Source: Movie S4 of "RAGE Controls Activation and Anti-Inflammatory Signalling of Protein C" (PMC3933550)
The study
The authors use intravital microscopy of cremaster muscle venules in living, anaesthetised mice, with and without the receptor RAGE, to test how protein C and activated protein C (aPC) relate to leukocyte adhesion during inflammation.

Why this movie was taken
It is one of four example films covering wild-type and RAGE−/− mice, each as control or with aPC. This one is a RAGE−/− mouse given human aPC (24 µg/kg/h for 3 h), with the muscle inflamed by TNFα (500 ng into the scrotum, 3 h). It is a single greyscale transmitted-light view through a 40x saline immersion objective; there is no fluorescent marker or colour. The filmed venule is 21 µm in diameter; the paper does not say which vessel in the view it is. There is no scale bar. The printed clock runs from about 12:53:34 to 12:54:06, about 32 s. In the study, a leukocyte counts as adherent if it stays firmly attached for more than 30 s.

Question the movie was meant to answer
In this RAGE−/− mouse treated with aPC, do leukocytes adhere to the wall of the TNFα-stimulated venule, and how many?

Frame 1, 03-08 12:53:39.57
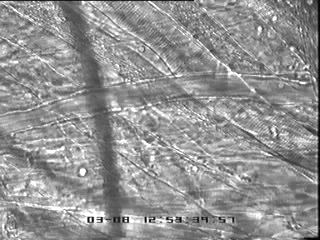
The system is the microcirculation of the living cremaster, where venules drain blood from between striated muscle fibres, whose sarcomere banding is visible here. In inflamed venules generally, TNFα makes the endothelium display selectins, which catch leukocytes and let them roll. Chemokines then activate leukocyte integrins such as LFA-1 and Mac-1, which grip ICAM-1 and hold the cell against the flow. RAGE on endothelium can also serve as a Mac-1 ligand (PMC3203087). This mouse lacks RAGE, so any firm adhesion must use the other ligands. aPC, an anticoagulant protease that also signals through EPCR and PAR1, was infused, and the test is whether leukocytes still hold on.

At this moment blood is probably moving briskly: the broad, sharply walled vessel contains lengthwise streaks rather than resolvable red cells, as expected when cells blur during an exposure. A dark, out-of-focus band crosses it, probably a second vessel darkened by haemoglobin. Most of the broad vessel's inner wall looks free of leukocytes, but one small round body, probably a leukocyte, sits just inside its upper wall near one end of the view. A second, fainter round body lies over the lumen on the other side of the crossing vessel. A single frame cannot tell whether either is adherent, rolling or outside the lumen; only staying put for over 30 s would count as adhesion.

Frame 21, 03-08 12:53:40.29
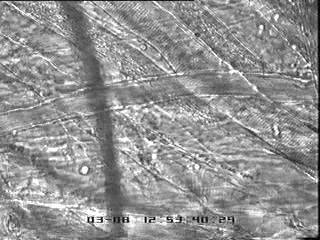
A leukocyte is rolling along the venule's endothelium. The round body just inside the upper wall moves steadily toward the nearer end of the vessel, keeping close to that wall, and is still in view, though fainter, at 40.29. It covers about 17 µm in 0.7 s if this is the 21 µm venule, or roughly 25 µm/s. In similar TNFα-treated RAGE−/− venules the blood at the centreline runs near 2.8 mm/s (PMC3203087), so a cell moving about a hundredfold slower must be braked by the wall, most likely on selectin bonds that break and re-form. It also shows which way the venule's blood flows.

The fainter body over the lumen upstream of the crossing vessel does not travel, so it is either attached or outside the lumen. Flow streaks persist. Late in the interval the vessel and muscle fibres shift together, probably with a breath, and the bright round bodies outside the vessel move with them, consistent with their lying in the tissue.

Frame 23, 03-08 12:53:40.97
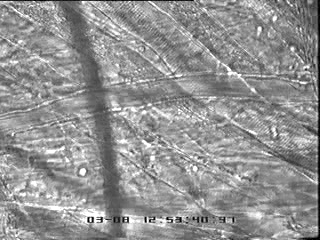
The rolling leukocyte is still in the venule, a further 2 µm or so along the upper wall, so its selectin-type hold survives a jolt of the whole tissue. In these 0.08 s the fibres, vessel walls and bright bodies outside the vessel spring back together to where they were before the displacement, which looks like the end of a breath. Because the vessel is carried with the muscle, a leukocyte's progress has to be judged against the nearby wall; against that wall this one is still advancing.

The fixed body upstream keeps its place over the lumen. Lengthwise streaks show that blood probably still flows and shears the endothelium, but so short a step adds nothing to the 30 s test.

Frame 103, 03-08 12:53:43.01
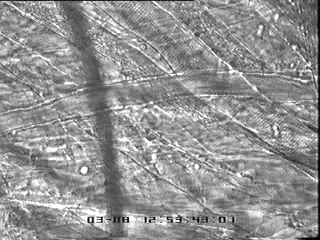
The venule passes one rolling leukocyte on and receives another. The first keeps rolling along the upper wall and leaves the view at about 40.9 s. At about 42.4 s a second small bright body enters at the upstream end, over the middle of the lumen, and creeps downstream at roughly 10 µm/s. That is far too slow for free flow, so it is probably a leukocyte rolling on the venule's near or far face. Selectin-type capture is therefore working in this TNFα-treated, RAGE-deficient vessel. The fixed body over the lumen stays where it was, still well short of the 30 s criterion.

The muscle rocks with its vessels about every 0.67 s, or 90 times a minute, a regular rhythm that fits breathing and is far too slow for a mouse heart. The venule keeps about the same width, so there is no sign of constriction or dilation that would alter wall shear.

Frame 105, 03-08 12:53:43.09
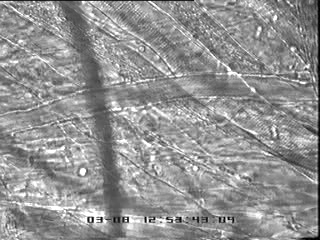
The muscle recoils from the latest breath: within 0.08 s the fibres, the walls of the broad vessel and the round bodies outside it all return by nearly the same small amount. The bodies keep almost the same spacing, so the tissue is displaced as a sheet rather than shortened along its fibres. That favours a passive push from breathing over a local twitch, though a contraction elsewhere could also drag this region.

The second rolling leukocyte is near the upstream end of the venule, where it would move only about a micrometre in this time. The fixed body ahead of it over the lumen keeps its place. Small changes in the wall's brightness come with the shift and are not evidence of a new cell arriving. Lengthwise streaks are consistent with continued flow, but this step is too brief to say anything new about adhesion.

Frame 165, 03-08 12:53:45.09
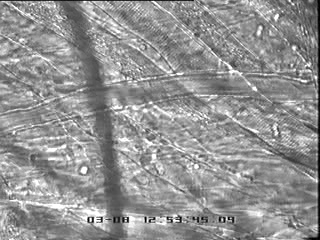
The second leukocyte rolls faster now, covering roughly 45 µm of the venule in these 2 s, a little over 20 µm/s. It passes the fixed body over the lumen at about 43.9 s without stopping. That contrast is informative: one cell is sliding on short-lived bonds, while the other body, if it is a leukocyte in the same lumen, resists the same shear. The fixed body could still lie above or below the vessel. Changing lumen streaks and steady width suggest continued flow.

The muscle rocks three more times, at 43.7, 44.4 and 45.1 s, keeping the same rhythm, as expected of breathing.

Below the broad vessel, small dark bodies move in single file through narrow capillaries near a persistent dark oval. They are probably red cells, darkened by haemoglobin, and they travel the opposite way to the rolling leukocyte, so the capillary and the venule carry blood in opposite directions here.

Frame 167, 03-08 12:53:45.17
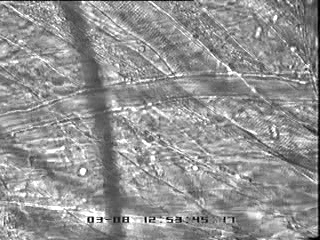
The muscle recoils again as one sheet: within 0.08 s its fibres, the vessel walls and the round bodies outside the vessel all shift back by nearly the same small amount, completing another breath. The broad vessel keeps its width.

The rolling leukocyte is still in the lumen, now approaching the dark crossing vessel, and the fixed body behind it keeps its place. A bright spot that appears to lie inside the lumen further downstream sits on the thin fibre crossing the vessel, so it is probably part of tissue above or below the vessel, not an attached cell. Some lumen streaks differ between the two moments, as expected if blood keeps flowing, although the movement could contribute. This step is too short to add to the adhesion test.

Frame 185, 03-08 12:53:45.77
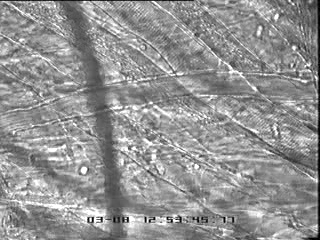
Red cells pass intermittently through a branching capillary below the broad vessel. Small dark bodies travel in single file toward a fork close to the persistent dark oval, running opposite to the venule's flow, and crowd as they slow there. They do so while the surrounding fibres and bright bodies are almost still, so a focus change did not produce them. Slowing at a fork is common when red cells must deform to enter narrow branches, though pressure upstream could also be falling.

In the venule the rolling leukocyte has slowed to about 12 µm/s as it nears the dark crossing vessel, roughly half its recent speed. Rolling usually proceeds unevenly because bonds form and break at random, so this need not mean integrin activation. The fixed body over the lumen keeps its place, and lumen streaks and width are unchanged.

Only near the end does the muscle shift again as a sheet, with another breath.

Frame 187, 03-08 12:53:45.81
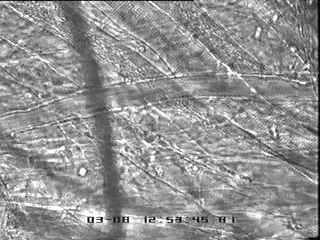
The muscle recoils from the breath at the end of the last interval: within a single step of less than a tenth of a second its fibres, the venule walls and the round bodies outside the vessel all shift by nearly the same small amount and in the same direction. The broad vessel keeps its width, so this is whole-tissue displacement with no sign of a change in vessel tone.

The rolling leukocyte is just reaching the edge of the dark crossing vessel and moves too little in this time to measure. The fixed body over the lumen upstream stays put. Beside the persistent dark oval, the capillary fork still holds dark bodies, probably red cells in transit, but this step coincides with tissue movement and adds little.

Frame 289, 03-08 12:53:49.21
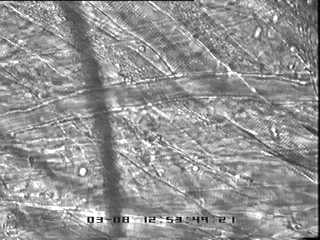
The leukocyte rolls on beneath or above the dark crossing vessel and comes out on its far side, covering close to 60 µm of venule in 3.4 s, on average about 18 µm/s. It is hard to see against the dark band but is clear again from about 47.4 s, on the same path, so it is the same cell. Continuous rolling without arrest means selectin-type bonds are holding it while integrins have not yet locked it down. Whether that reflects missing RAGE, aPC or simply too little time with chemokine cannot be told from one cell.

The fixed body upstream still keeps its place over the lumen, now for about 9.6 s. The venule's width is steady and its streaks keep changing, consistent with continued flow.

Below, red cells in one capillary branch slow almost to a halt between about 46.6 and 48.2 s and then stream on, so this branch is perfused in bursts. The muscle rocks with each breath, and the large bright round body keeps its place relative to the surrounding fibres.

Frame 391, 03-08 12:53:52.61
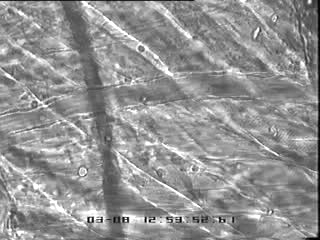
The leukocyte is still rolling along the venule, about 14 µm/s over this interval, and shows no arrest. From about 51.3 s the muscle is seen at another depth, briefly at first and then steadily from about 52 s, and the sarcomere banding fades. Earlier breaths moved the tissue without such a change, so this is probably the observer refocusing. The broad vessel keeps its course and width, so there is no change in vascular tone.

At the new depth a small dark-rimmed body appears just inside the venule's lower wall, downstream of the dark crossing vessel. It may be a leukocyte held on endothelium that was out of focus before, or a cell lying above or below the lumen. Because other round bodies sharpen with it, including one at the upper wall upstream, its appearance is not evidence of fresh capture. The fixed body over the lumen upstream is visible at both depths and has not moved.

Above the venule, a round body between two fibre-like borders keeps its place, probably an interstitial cell or one stalled in a capillary.

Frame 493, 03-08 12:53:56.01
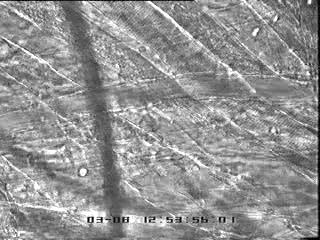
The venule now shows both behaviours side by side: one leukocyte rolling and other bodies held. The rolling cell, though lost at some depths, has advanced about 30 µm by 56.0 s, around 9 µm/s, slower than before but not stopped. The candidate cell inside the lower wall keeps returning to the same spot relative to the wall after being lost to focus, so rolling is unlikely for it. The fixed body over the lumen upstream has also stayed put, for about 16 s. Firm adhesion is possible for both, but so is a fixed structure in the wall or overlying tissue. Their bright centres are about as wide as the rolling leukocytes', so size does not argue against leukocytes.

The depth of view alternates several times, near 53.9, 54.8 and 55.8 s, with sarcomere banding sharpening as the candidate fades. Breathing keeps its steady 0.67 s rhythm, while these changes are slower and uneven, so refocusing explains most of them better than breathing does. The venule keeps its width and changing streaks, consistent with continued flow.

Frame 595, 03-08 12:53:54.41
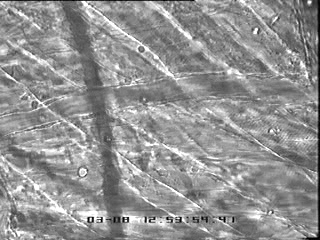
The candidate cell inside the venule's lower wall is still being held, about 8 s after it was first seen. It returns to the same place at about 56.6, 57.2, 58.3 and 58.8 s and is still there at 59.4 s, vanishing only when the focus moves to the depth where sarcomere banding sharpens. Meanwhile the rolling leukocyte advances another 30 µm or so past it downstream, at about 9 µm/s. Two cells in the same shear behaving so differently makes firm adhesion, or a fixed structure, likelier than slow rolling for the candidate.

The fixed body over the lumen upstream of the dark crossing vessel has now kept its place for nearly 20 s. A dark-rimmed body also keeps its place at the upper wall nearby. It seems to lie on or just outside the wall, so it may be perivascular. None of these has reached the 30 s criterion. Lumen streaks still change and the venule's width is steady, consistent with continued flow.

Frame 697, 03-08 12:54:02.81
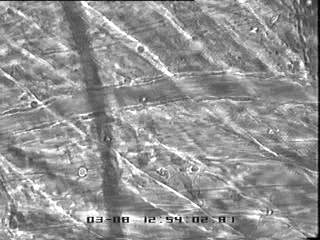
The rolling leukocyte reaches the downstream end of the venule and leaves the view at about 01.6 s. It has crossed the whole visible vessel, roughly 260 µm, in about 19 s without arresting, averaging about 13 µm/s. The endothelium can thus catch and slow leukocytes, but this cell never converted to firm adhesion along that length.

The candidate near the lower wall is still held, for about 11 s. It is lost near 01.5 s when the banded muscle comes into focus and is back in the same spot at 02.3 and 02.8 s. The lower wall is now sharp and a gap separates it from the body, so if adherent it probably sits on the vessel's near or far face; it could also lie above or below the lumen. The fixed body upstream stays in place when in focus. Another small body keeps its place over the dark crossing vessel.

From 59.4 to 00.8 s the focus stays constant while breaths continue to rock the tissue, which confirms that breathing alone does not cause the depth changes. Ringed bodies sharpening in the muscle below are probably interstitial cells revealed by depth, not new arrivals.

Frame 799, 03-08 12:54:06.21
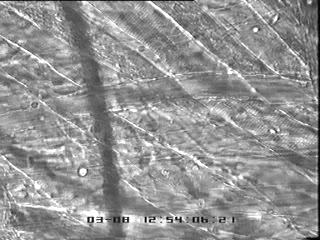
The venule carries no further rolling leukocyte that can be made out, and the held bodies stay held. The candidate near the lower wall is sharp at 02.8 s, then only a faint dark-rimmed spot as the focus moves toward the depth where sarcomere banding sharpens, but it keeps the same place to 06.2 s. It has been followed for nearly 15 s and gives no sign of detaching. The fixed body over the lumen upstream of the dark crossing vessel is bright at this depth and has stayed put since the film began, over 26 s. The body at the upper wall beside it keeps its place as a ring, so it is fixed on or beside the vessel, possibly perivascular.

None of these reaches the 30 s criterion, and none can be placed inside the lumen with certainty. Steady width and changing streaks suggest continued flow.

In the capillary below, red cells slow almost to a standstill from about 65 s of the running clock, that is 05 s after the minute, so perfusion there has paused again.

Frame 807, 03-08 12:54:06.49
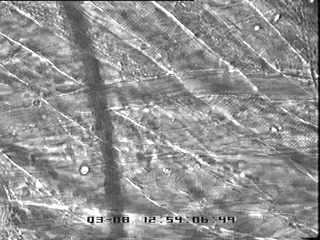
The muscle begins another breath: fibres, vessel walls and round bodies shift together by a small, nearly equal amount, mostly in the last 0.1 s, with little change in venule width, so vascular tone appears unchanged.

No leukocyte is seen to roll or arrest in the broad venule over these 0.28 s. The candidate near the lower wall is very faint because the focus stays at the banded depth, so its dimness cannot be read as detachment. The fixed body over the lumen upstream and the body at the upper wall beside it keep their places relative to the vessel. Lumen streaks still vary, consistent with continued flow.

In the capillaries below, red cells are almost stationary, and one small dark body becomes more distinct. Slow or halted red cells show up more sharply than cells in transit, though the tissue movement could add to this.

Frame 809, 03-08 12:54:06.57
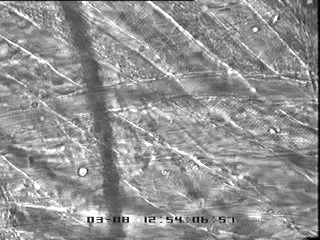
The muscle recoils from the breath. Within 0.08 s its fibres, both crossing vessels and the bright round bodies shift back together by nearly equal amounts, so the tissue moves as a sheet, and the broad venule keeps about the same width.

The venule shows no new leukocyte arrest. Upstream of the dark crossing vessel, beneath the body at the upper wall, the small round body over the lumen is still where it has been all along, so it is not a fresh capture. It could be a leukocyte attached to the vessel's near or far face, or a cell outside the lumen. The candidate near the lower wall is too faint in this single step to judge.

Below the venule, the small dark body in the capillary is less distinct and the nearby dark oval also fades. A red cell moving on would fit, but the recoil of the tissue may explain both.

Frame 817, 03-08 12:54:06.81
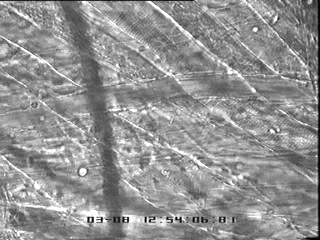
Red cells are moving again through the narrow capillaries below the venule after their near-standstill. The fibres, walls and bright round bodies stay almost still over these 0.24 s, yet small dark bodies change place quickly on both sides of the dark crossing vessel. With so little tissue movement, single-file transit is likelier than refocusing. They continue in the direction seen earlier, toward the fork near the dark oval and out along its branches, opposite to the venule's flow. A stop followed by a restart suggests that perfusion of this branch is being gated upstream or at the fork, but this film cannot show which.

The broad venule gains no leukocyte that visibly rolls or arrests. The body over the lumen upstream, and the one at the upper wall above it, keep their places to the end. The first has now been in place for 27 s, close to but short of the 30 s needed to call it adherent. Lumen streaks still vary and the venule's width is steady, consistent with continued flow.

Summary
Inflamed venules recruit leukocytes in steps: TNFα-activated endothelium captures them with selectins, they roll, and activated integrins then grip ligands such as ICAM-1 and resist shear. In this mouse RAGE is absent and aPC has been infused.

The broad vessel is probably the filmed 21 µm venule. Its streaks keep changing and its width is steady, so blood flows without obvious change in tone. Two leukocytes roll through it in the same direction and neither arrests. The first rolls along the upper wall at about 25 µm/s and leaves at about 40.9 s. The second enters at about 42.4 s, crosses roughly 260 µm of vessel at an uneven 9 to 24 µm/s, and leaves at about 54:01.6. Meanwhile a few small bodies over or beside the lumen do not move. The muscle rocks with breathing about 90 times a minute. The changes of depth from about 51.3 s do not follow that rhythm and are probably refocusing. Below the venule, red cells run in single file the opposite way, in bursts.

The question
The movie answers partly. I count no leukocyte proven firmly adherent, two rolling, and two possible adherent cells over the lumen. One lies upstream of the dark crossing vessel and stays in place from 39.57 to 06.81. The other lies near the lower wall downstream (sharp at 52.61, 59.41 and 02.81) and stays from about 51.3 s, faintly to the end. A third body, at the upper wall from about 52 s, may be perivascular. Each could also lie outside the lumen.

The film lasts only about 27 s, so the 30 s criterion cannot be met within it. Zero proven is not zero adherent. By contrast, the RAGE−/− control film (Movie S3) shows a clump of round cells lodged along its venule wall, but one venule each cannot establish an aPC effect. In related work, protein C did not further lower TNFα-induced adhesion in RAGE−/− mice, whose adhesion was already reduced (PMC4024424). This film alone cannot separate effects of aPC, RAGE loss or scarce capture.

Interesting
1. Capture and rolling still work here, yet the second cell rolled for about 19 s without arresting. Slow conversion from rolling to arrest, rather than absent capture, may therefore limit adhesion. The rolling is clear; the cause is a guess, from two cells. Measuring rolling speed and arrest per rolling cell in all four groups, with LFA-1 or Mac-1 blocked, would test it.

2. The body upstream holds still for 27 s while a rolling leukocyte of similar apparent size passes it. It could be an adherent leukocyte on the near or far face of the vessel, or an interstitial cell. Its persistence is clear, its identity is not. Labelled leukocytes and plasma, with depth sectioning, would decide.

3. Red cells in the branching capillary nearly stop at about 41, 47 and 65 s of the running clock (the last being 54:05) and then stream on. Direction and pauses are clear; whether a plugged branch, arteriolar tone or uneven pressure causes them is unknown. Imaging labelled red cells and leukocytes upstream would show it. The dark crossing band, by contrast, shows no visible moving cells, so its identity as a vessel rests mainly on its darkness.

